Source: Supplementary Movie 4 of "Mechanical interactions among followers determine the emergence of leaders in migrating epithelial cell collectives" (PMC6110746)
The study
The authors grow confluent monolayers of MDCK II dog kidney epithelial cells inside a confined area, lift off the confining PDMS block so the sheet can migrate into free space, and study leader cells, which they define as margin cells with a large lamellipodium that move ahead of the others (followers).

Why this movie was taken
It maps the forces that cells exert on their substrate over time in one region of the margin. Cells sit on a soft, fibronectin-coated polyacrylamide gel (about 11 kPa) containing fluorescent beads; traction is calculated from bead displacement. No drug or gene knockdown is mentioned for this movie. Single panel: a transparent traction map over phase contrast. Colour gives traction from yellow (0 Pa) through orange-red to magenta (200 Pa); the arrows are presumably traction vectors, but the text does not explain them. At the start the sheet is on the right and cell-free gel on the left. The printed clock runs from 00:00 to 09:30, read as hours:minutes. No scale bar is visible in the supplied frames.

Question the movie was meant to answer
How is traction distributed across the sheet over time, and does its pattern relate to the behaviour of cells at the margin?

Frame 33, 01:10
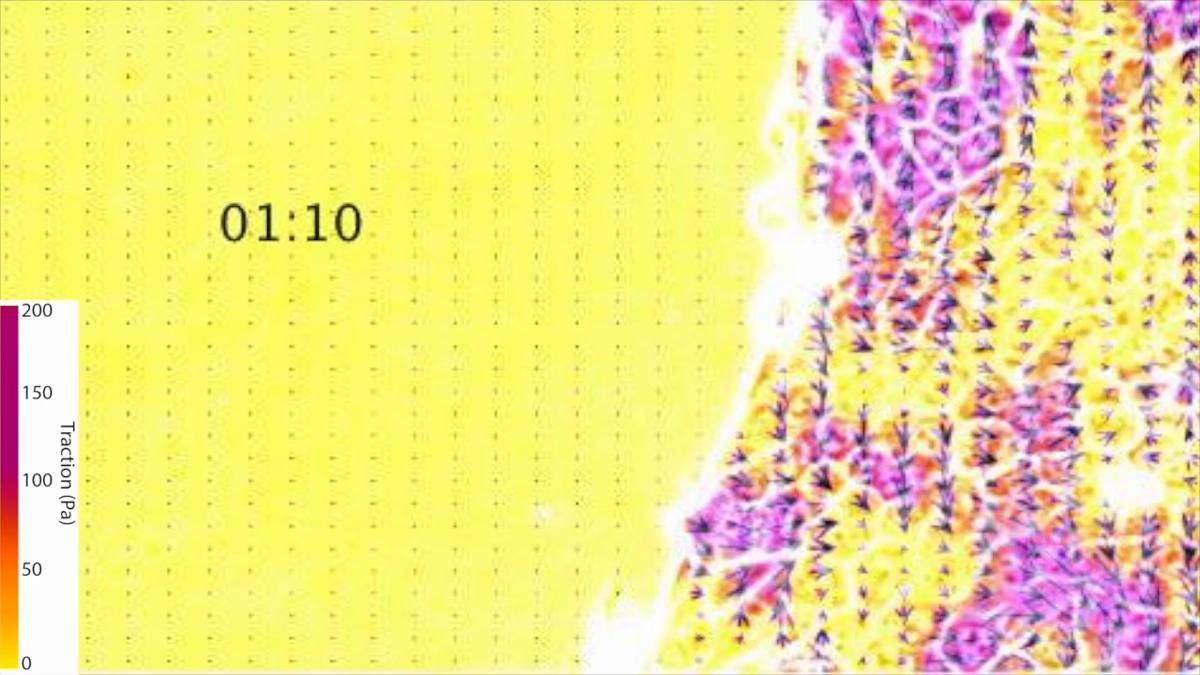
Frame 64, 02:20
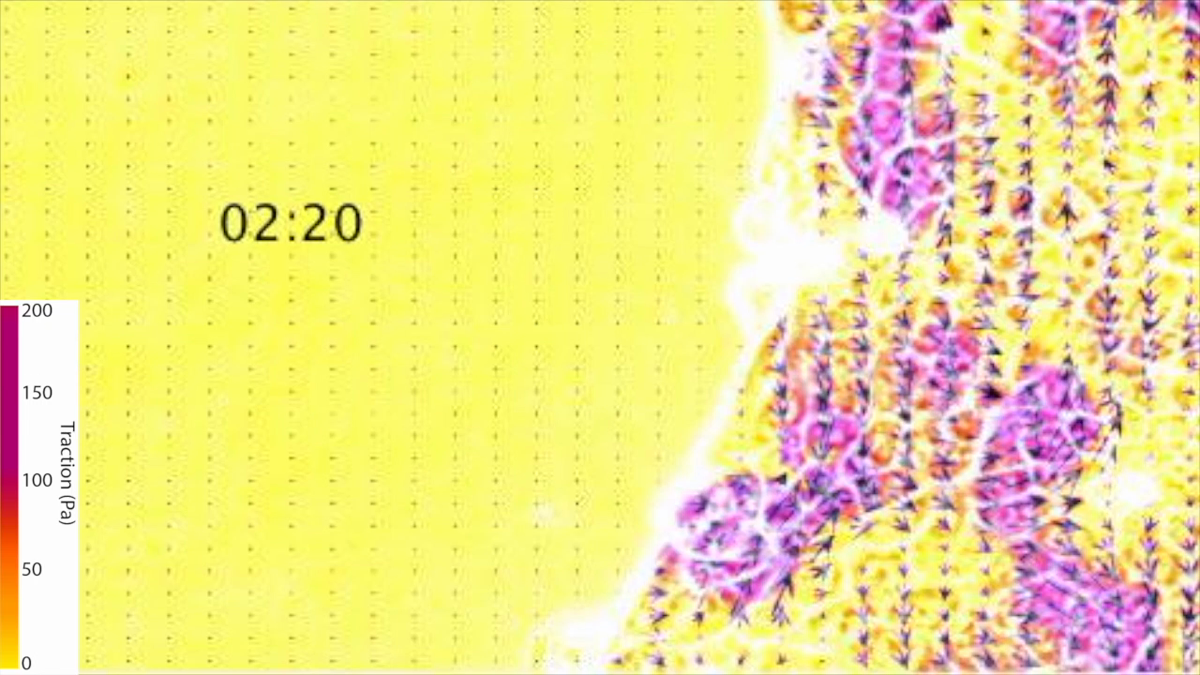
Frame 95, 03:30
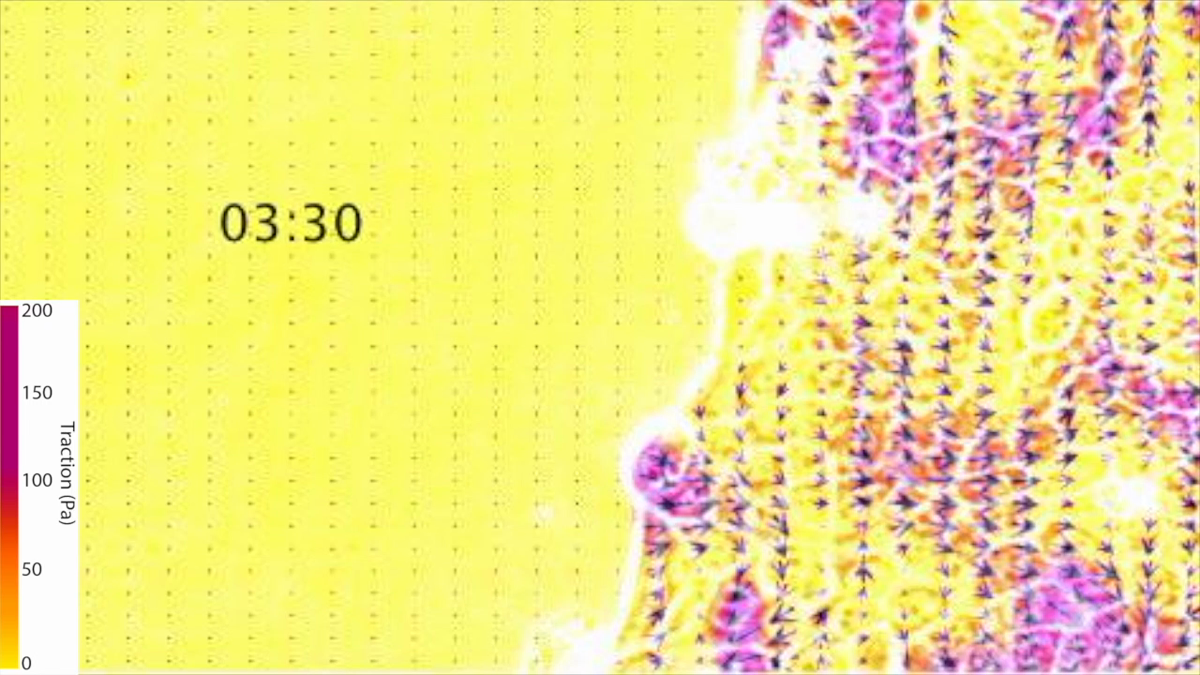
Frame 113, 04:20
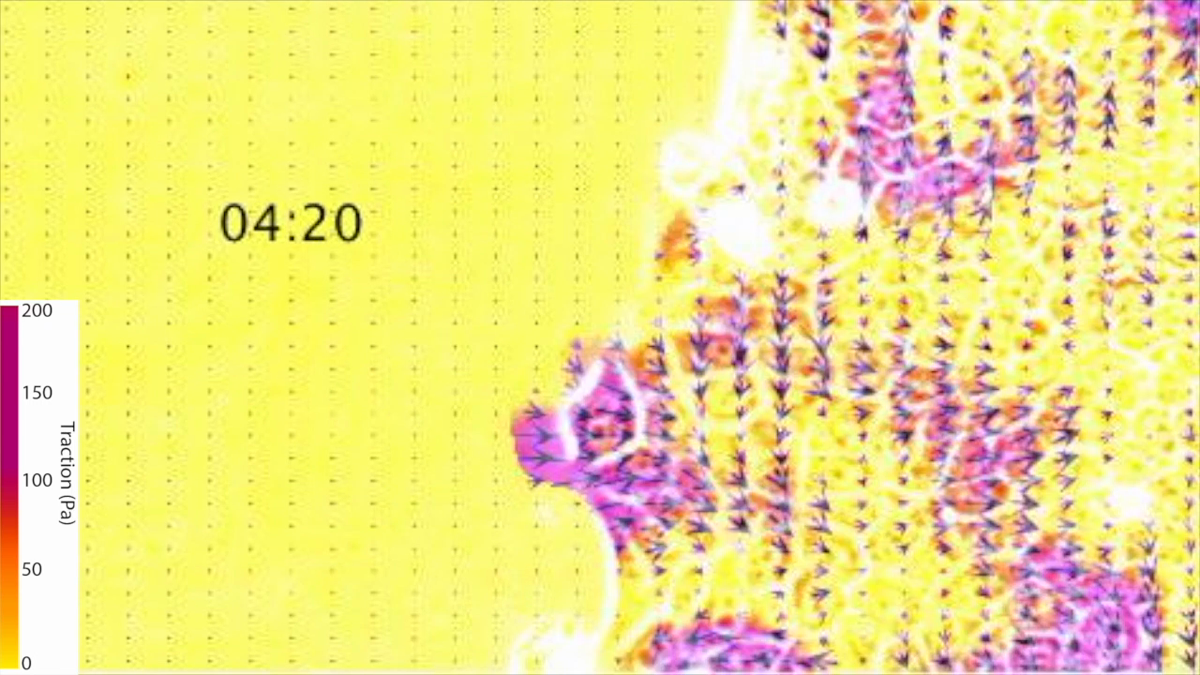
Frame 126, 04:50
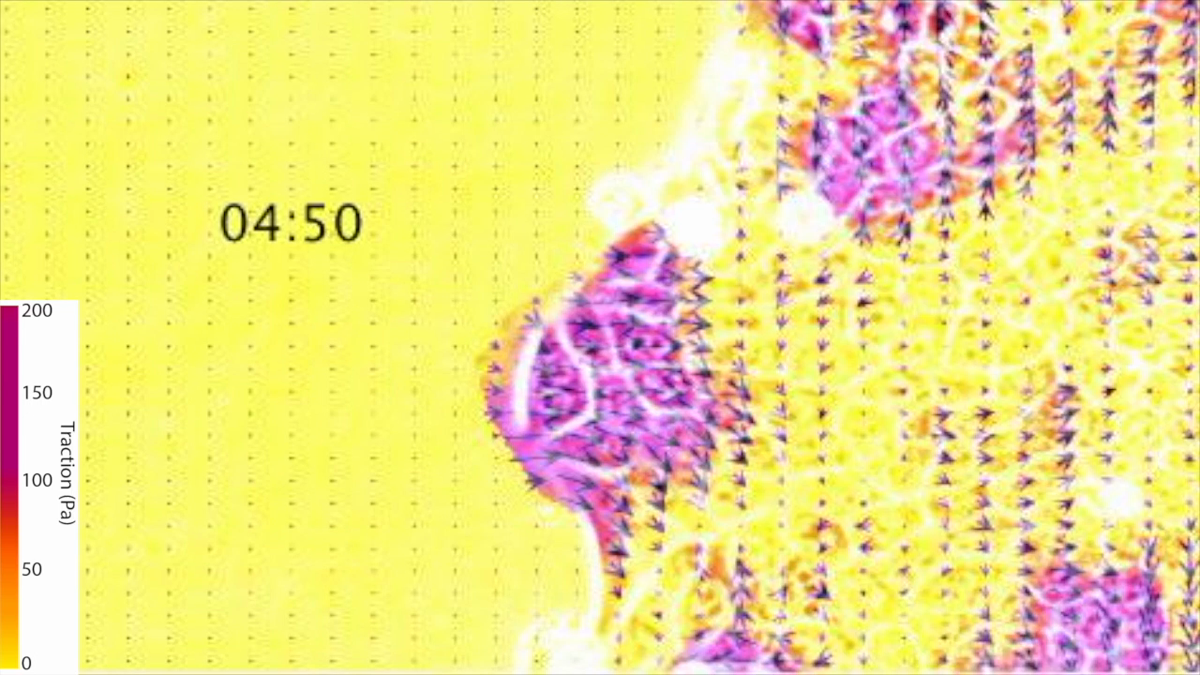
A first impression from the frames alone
Deep pulling chain forms, dissolves and leaves a low-pull interval before the lamellipodium appears. Seen: from 02:20 to 02:40 strong traction runs from one edge group back to a deep follower arc. The chain parts at 02:50, edge pull is weakest near 03:10, and the bulge cell then pulls again and extends a lamellipodium by 03:40. Inference: release of rearward follower load, rather than peak load, may permit protrusion (load, release, protrude). This differs from simple 'strong follower pull selects the leader'. A chance fluctuation in one region is the main alternative.

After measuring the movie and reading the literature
Followers' grip falls before one leader cell protrudes
In one sheet of kidney cells, the grip of the followers on the gel behind one future leader cell fell by about 70% before that cell spread forward, but the same kind of fall happened where no leader formed, and the authors' companion stress map does not show the followers' tension being released.

The first reader saw a chain of strong pulling run back from the edge, break, and leave a quiet interval before a leader cell spread, and suggested that release of follower load permits protrusion. There is one such event, so whether it recurs could not be tested. The two tests I could run, specificity and follower tension, came out against release.

The follower fall is real. In the first three rows behind the site, traction drops from about 105 Pa at 2:20-2:30 to about 30 Pa at 3:10, and this survives moving the measured region. The deep arc falls and partly returns; rows 3-6 hardly change. The edge cell dips only to about 102 Pa and is back at 124 Pa by 3:30, so 'low pull' is too strong for it. Mean traction in the whole sheet falls 28% over the same time. The lamellipodium is absent at 3:30 and large at 3:40, but a bulge already grows during the fall. Traction just behind the site does not recover first. Colours saturate near 134 Pa, so the peak heights are unknown.

Specificity: before 3:40, 7 falls of the same kind occur at 5 of 5 margin positions away from the leader, about 2-3 independent patches. In Movie 5 one site falls from 109 to 12 Pa and makes no leader.

Tension: Movie 6 maps cell-cell stress in the same field on the same clock. In rows 1-3 it rises from about 8 Pa at 2:00-2:10 to 22 Pa at 3:10 and 30 Pa at 3:50. Against my reading, stress at the edge cell itself slips from 29.5 to 19 Pa between 3:00 and 3:40, margin-tied boxes show a similar drop at 3:40, and follower stress was already 26-28 Pa at the start without protrusion. Stress is also computed from traction and depends on the field edges. A brief unloading of the edge cell is therefore not excluded; release of the followers is not what this map shows.

The paper reports raised follower traction and stress before leaders and shows snapshots of this field, but I found no plot of traction up to protrusion. Its pulling test stretched the sheet for two minutes, then relaxed it, so it does not by itself separate pull from pull-and-release.

Conclusion: most likely an ordinary traction fluctuation. What is left as new is that traction and computed stress run in opposite directions before this one protrusion. Its generality and cause are untested; raw force fields of many leaders, aligned on first protrusion, against non-leader sites would settle it.

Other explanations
1. LOAD, RELEASE, PROTRUDE (first reader). For: order in time; edge traction dips at 3:10 and recovers by 3:30; edge-cell stress slips from 3:00 to 3:40. Against: stress in rows 1-6 rises; equal falls make no leader. ~15%, mainly in the form of a short unloading of the edge cell.
2. SUSTAINED PULL SELECTS THE LEADER (authors). For: traction, later stress, are raised behind the site beforehand. Against: follower traction is near its lowest at protrusion; the highest stress for the first 3 h lies above the site at y~240-400; stress was as high at 0:00-0:20 without protrusion. ~40% as a contributing cause, compatible with the best explanation.
3. COLOUR OR RECONSTRUCTION ARTEFACT. For: colour cap; 28% sheet-wide decline; a regularisation parameter chosen by cross-validation could vary between images (inference). Against: the local fall is ~70% and stable to ROI shifts. <10% for the follower fall; ~35% for the edge dip.
4. FOLLOWERS LOSE GRIP AND PASS LOAD THROUGH JUNCTIONS. Fits falling traction with rising stress, 1 event; see novel case. ~12%.
5. EDGE CELL ROUNDS UP. For: round with a halo at 3:30. Against: no division seen; does not explain the follower fall. ~10%.

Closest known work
Nearest opened: PMC6110746 (the source). Same field; reports raised follower traction and stress before leaders. Left as new: the fall in follower traction before protrusion, and its opposite course to stress, in 1 event.
PMC11023636 (opened): PIEZO1 activity suppresses leader formation in keratinocytes and enhances retraction; no traction sequence at a leader site.
PMC3585344 (opened): limits of monolayer stress maps.
Dean et al. 2019, 'Decreasing Wound Edge Stress Enhances Leader Cell Formation', smooth muscle (not opened; title only, from the reference list): nearest printed relative of the release idea.
PMC8942371, PMC5379206 (search results only): single-cell protrusion cycles with traction; MDCK sheet forces. A search for the Notch1-Dll4 leader paper did not return it, so the search is incomplete.

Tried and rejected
Repeated frames as cause: rejected; 58 distinct images, fall spans several. ROI placement: rejected by jitter. Misaligned Movie 6: rejected. Margin detection fails near y~210 because of the printed clock; that row was not used. My first draft said the cell protrudes 'as tension peaks': narrowed, because edge-cell stress dips at 3:40 and rows 1-3 stress was nearly as high at 0:00. Movie 5: 32 images, 20 min apart; the script's labels assume 10 min and were doubled. A leader enters Movie 5 from below the field after an earlier bottom-edge rise and fall; its origin is out of view, so it is counted neither for nor against. Arrow directions were not measured.

